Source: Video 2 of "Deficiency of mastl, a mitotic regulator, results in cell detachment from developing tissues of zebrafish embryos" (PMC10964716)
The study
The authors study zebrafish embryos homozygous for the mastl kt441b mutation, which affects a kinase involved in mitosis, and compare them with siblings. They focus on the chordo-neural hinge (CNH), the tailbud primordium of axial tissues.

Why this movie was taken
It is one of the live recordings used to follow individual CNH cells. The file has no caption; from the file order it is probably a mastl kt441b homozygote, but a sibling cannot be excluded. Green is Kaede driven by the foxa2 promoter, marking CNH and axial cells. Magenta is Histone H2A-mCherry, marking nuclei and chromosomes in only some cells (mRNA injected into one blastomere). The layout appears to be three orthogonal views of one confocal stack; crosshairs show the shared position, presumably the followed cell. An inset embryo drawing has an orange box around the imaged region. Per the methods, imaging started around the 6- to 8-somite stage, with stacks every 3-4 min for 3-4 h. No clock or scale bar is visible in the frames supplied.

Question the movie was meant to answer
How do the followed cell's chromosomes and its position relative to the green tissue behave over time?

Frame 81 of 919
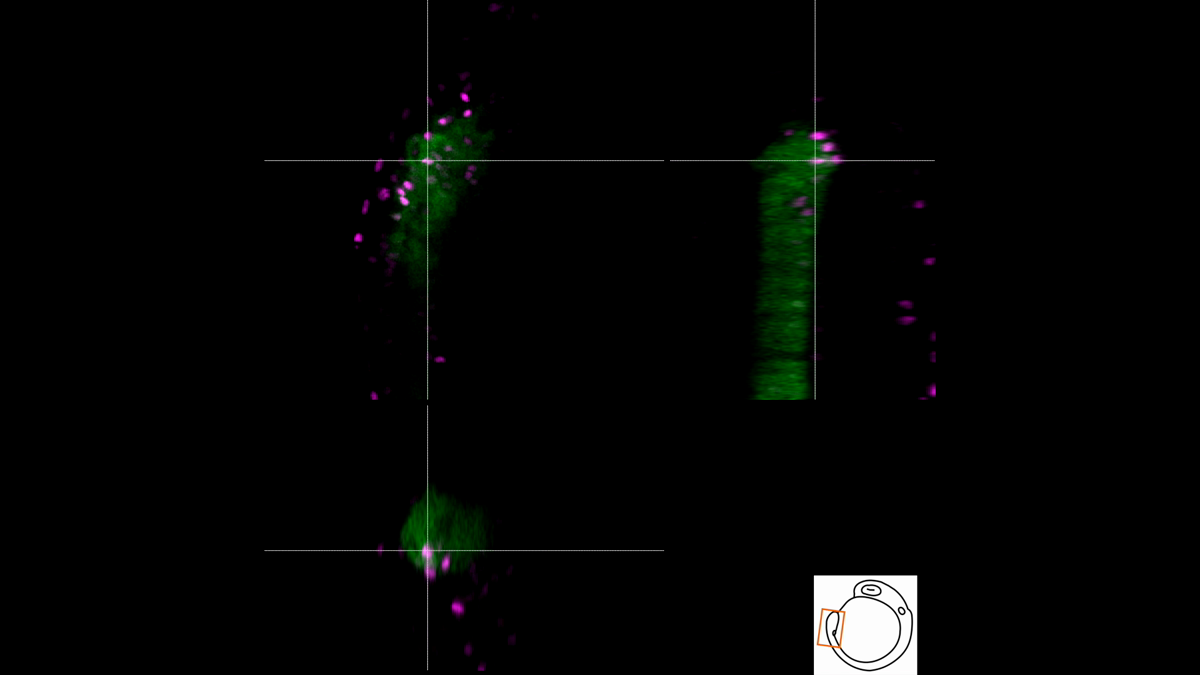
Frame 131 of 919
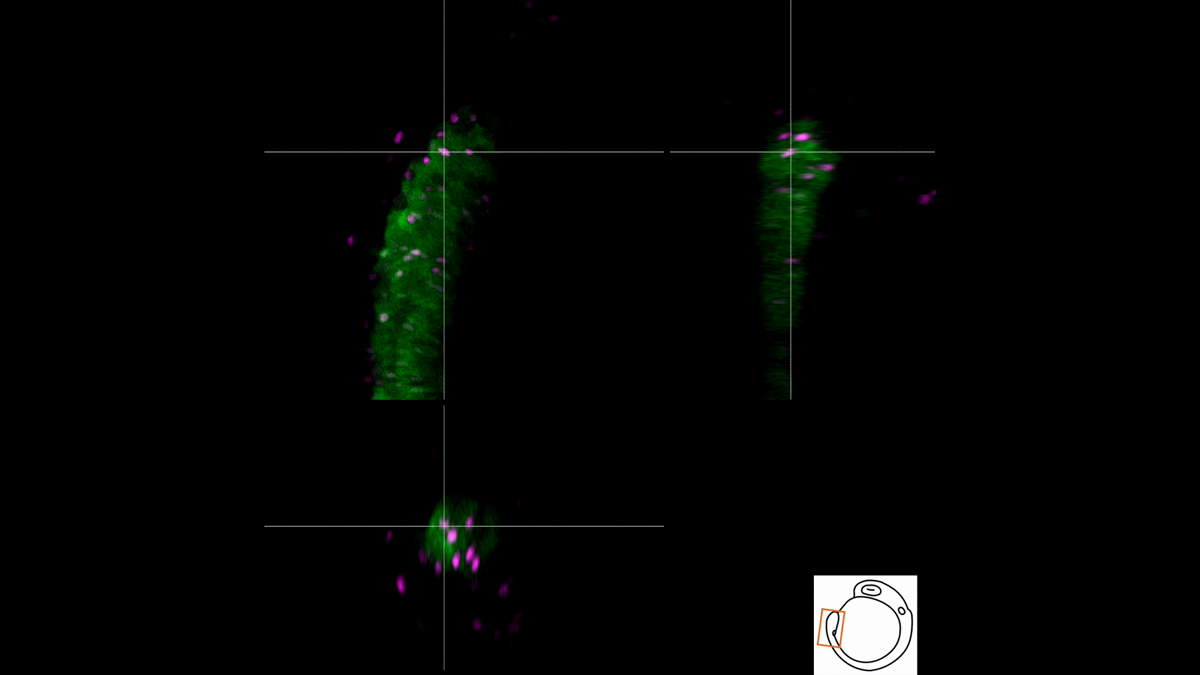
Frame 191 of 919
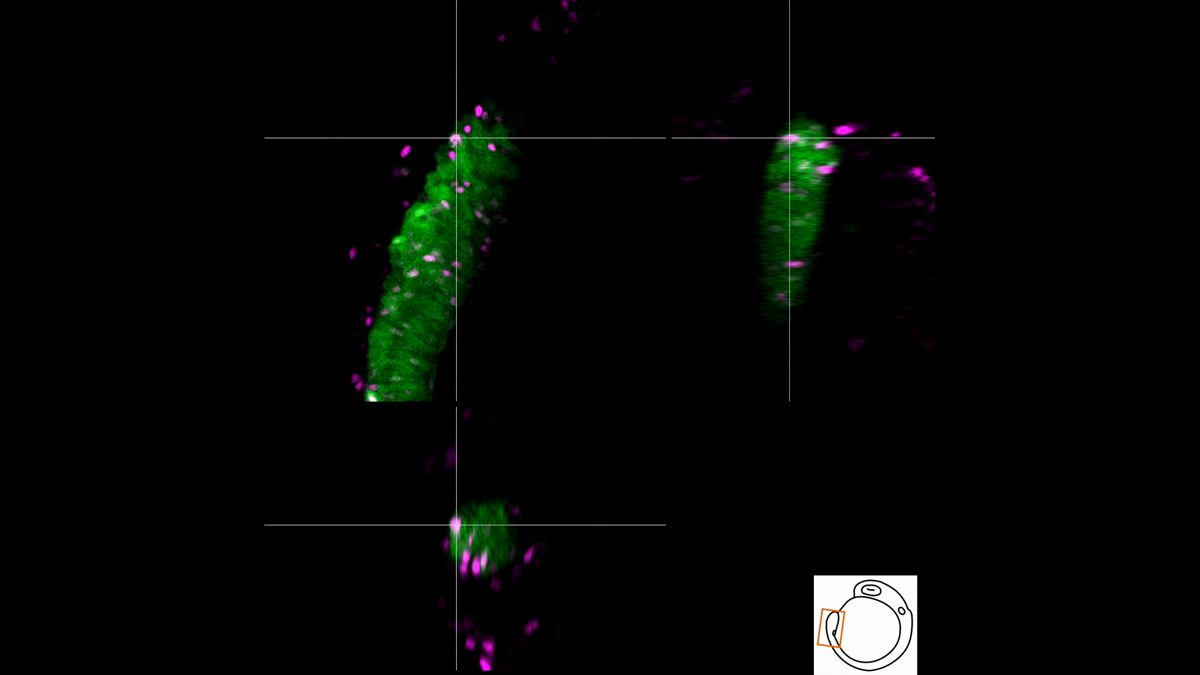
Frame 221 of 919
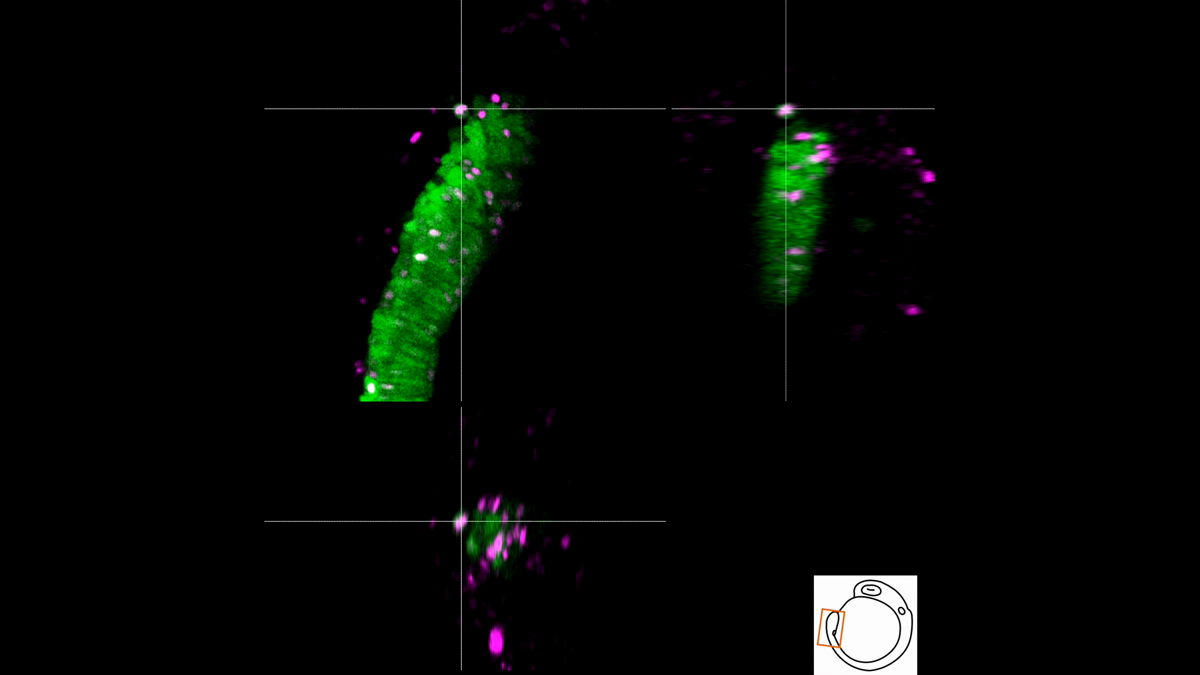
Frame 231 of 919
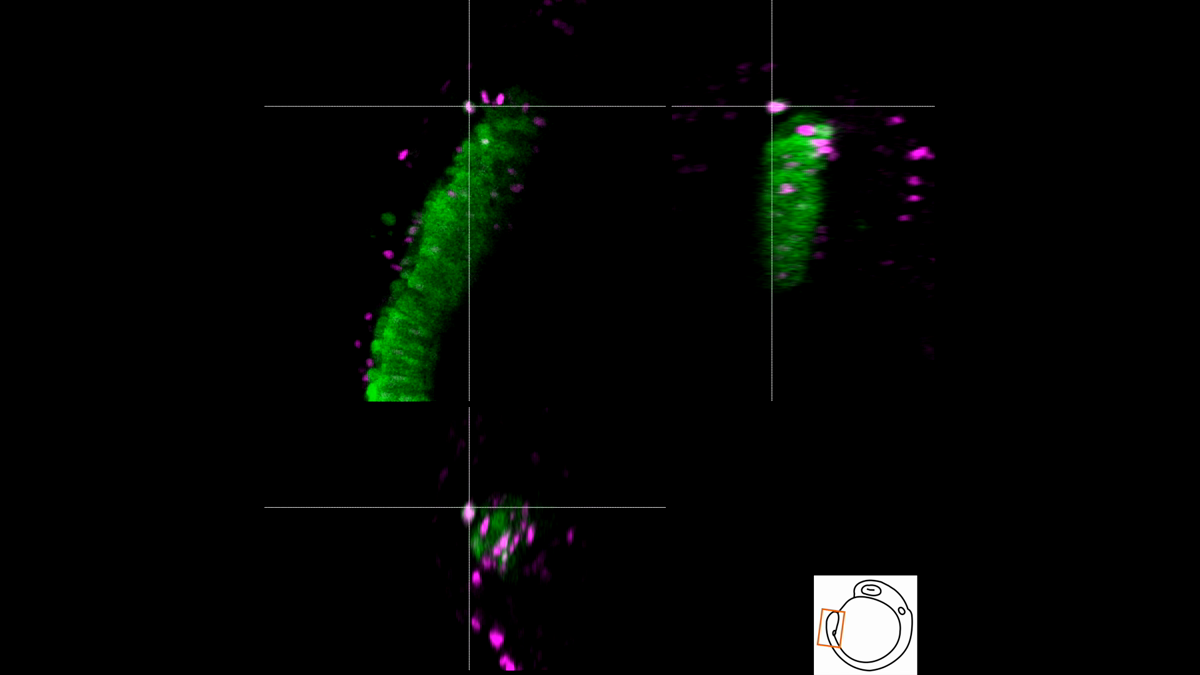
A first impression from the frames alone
Both probable daughters of one division leave the CNH, but only one returns. Frames and notes: two chromatin sets at 51-60 are followed separately. The probable sister leaves first and lies lateral with Kaede at 271-301, then remains outside to the end, while the followed cell rejoins. Inference: leaving may be a shared, lineage-inherited property set around the division, whereas return depends on later differences in distance from the rod, contact, adhesion or chromosome content. The sister left earlier and went farther, so distance alone could decide the outcome.

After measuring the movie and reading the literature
Two sister cells leave; only one returns
After one faulty cell division in a zebrafish mutant tail, both daughter cells slip out of the tissue and only one goes back in, which the paper's own Figure 5C already states.

The explanation the reader proposes needs many sister pairs compared with neighbours, and this dataset offers one usable pair. So the event can be confirmed, but its cause cannot.

The event is real and already published. Video 2 follows one cell of the chordo-neural hinge (CNH); Video 3 follows its sister. The files show the same images until frame 51, when the mother's chromosomes form two untidy clumps, and the crosshairs then part. The lateral Kaede-positive cell the reader noticed at frame 271 lies within a few pixels of the Video 3 cell.

I measured the green around each cell in three views at three thresholds. Both begin fully embedded. The sister is out by about frame 131 at every threshold, the followed cell by 211-231, some 28-35 minutes later if a time point is 3.5 minutes. The sister reached about 55-58 pixels from the nearest displayed green, the followed cell about 28. The followed cell is re-embedded from about 691-721, thinning again at the very end; the sister never is. Thus 2 of 2 daughters leave and 1 of 2 returns, and the sister left earlier and went farther, as the reader wrote. One caution: the followed cell is unambiguously separate only around 341-381, so it may have kept or soon regained contact.

The paper says this. Figure 5C's legend states that both daughters detached and the upper one returned; its panels show the lower one leaving first. Supplementary Figure S3 counts ten such daughters: three entered the CNH, one decondensed outside, two died, four stayed condensed outside.

The interpretation is partly supported. A shared cause around division fits, since 12 of 12 cells traced to their exit left during aberrant mitosis. An inherited tendency is not needed: one failed division yields two rounded, poorly attached cells, and the supplement's 'either or both' shows exit is not always shared. Decondensation time does not separate the fates (133 and 126 minutes). Distance fits, yet the sister touched green around 681-701 without embedding; that contact is brief, and later contact depends on threshold. Tissue movement may also have carried the rod to the cells. Chromosome content was not measurable.

No other movie repeats the event. The only other filmed pair (Videos 4-5) divides outside the CNH; one daughter ends beside the rod, the other remote.

The nearest outside result opened is PMC4696517, where confined MDCK cells leave to divide and both daughters return. What remains unexplained is why these sisters differed, and one pair cannot tell us. Score low.

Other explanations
1. Exit is an inherited lineage property beyond the shared failed division: Supp Fig S3 says 'either or both' daughters detach, so exit is not always shared; these exits are 28-35 min apart. About 8%.
2. Unequal chromosome content decides return: clumps look uneven and the paper describes two unequal clumps, but DNA was not measured and gain changes prevent it. About 20%, untested.
3. Tissue growth or drift brings the rod to the cell: both sisters approach the rod together from about 531 to 701, and the rod changes shape. About 30%; not separable here.
4. Decondensation timing decides return: against it, Fig 5C gives 133 and 126 min. Under 5%.
5. Not sisters or tracking switch: against it, identical movies to the split and the authors' own tracking. About 3%.
6. Threshold or viewing plane artefact: order and outcome hold at 3 of 3 thresholds and in three views. About 3% for the outcome; higher for exact contact times.

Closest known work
PMC10964716 (opened): the same event and cells in legend, figure and videos; nothing in the observation is left as new, only the unasked question of why sisters diverge. PMC4696517 (opened, passages): MDCK cells pushed out of confinement divide and both daughters return; same leave-and-return logic, but in vitro, normal mitosis, and both return. Only titles/openings seen: PMC5702049 (organoid sisters, 70% stay neighbours, 30% separate) and PMC12324399 (daughter reinsertion).

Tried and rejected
First run of the ring measure failed on a panel-size error and was rerun. My earlier statement that the sister stayed in touching range over 661-781 did not survive a threshold check with thin strands removed by opening: contact holds at 681-701 only; at 661 the gap is 6-9 px, and at 721-781 it is 0-2, 5-15 or 16-22 px depending on threshold, so I narrowed it and lowered the novel case. The same check weakened 'fully detached' for the followed cell outside about 341-381. Image correlation alone did not fix the time offset (6 of 15 disagreed); stage jumps were used too. DNA content and active versus passive return could not be measured. Videos 4/5 were not quantified.

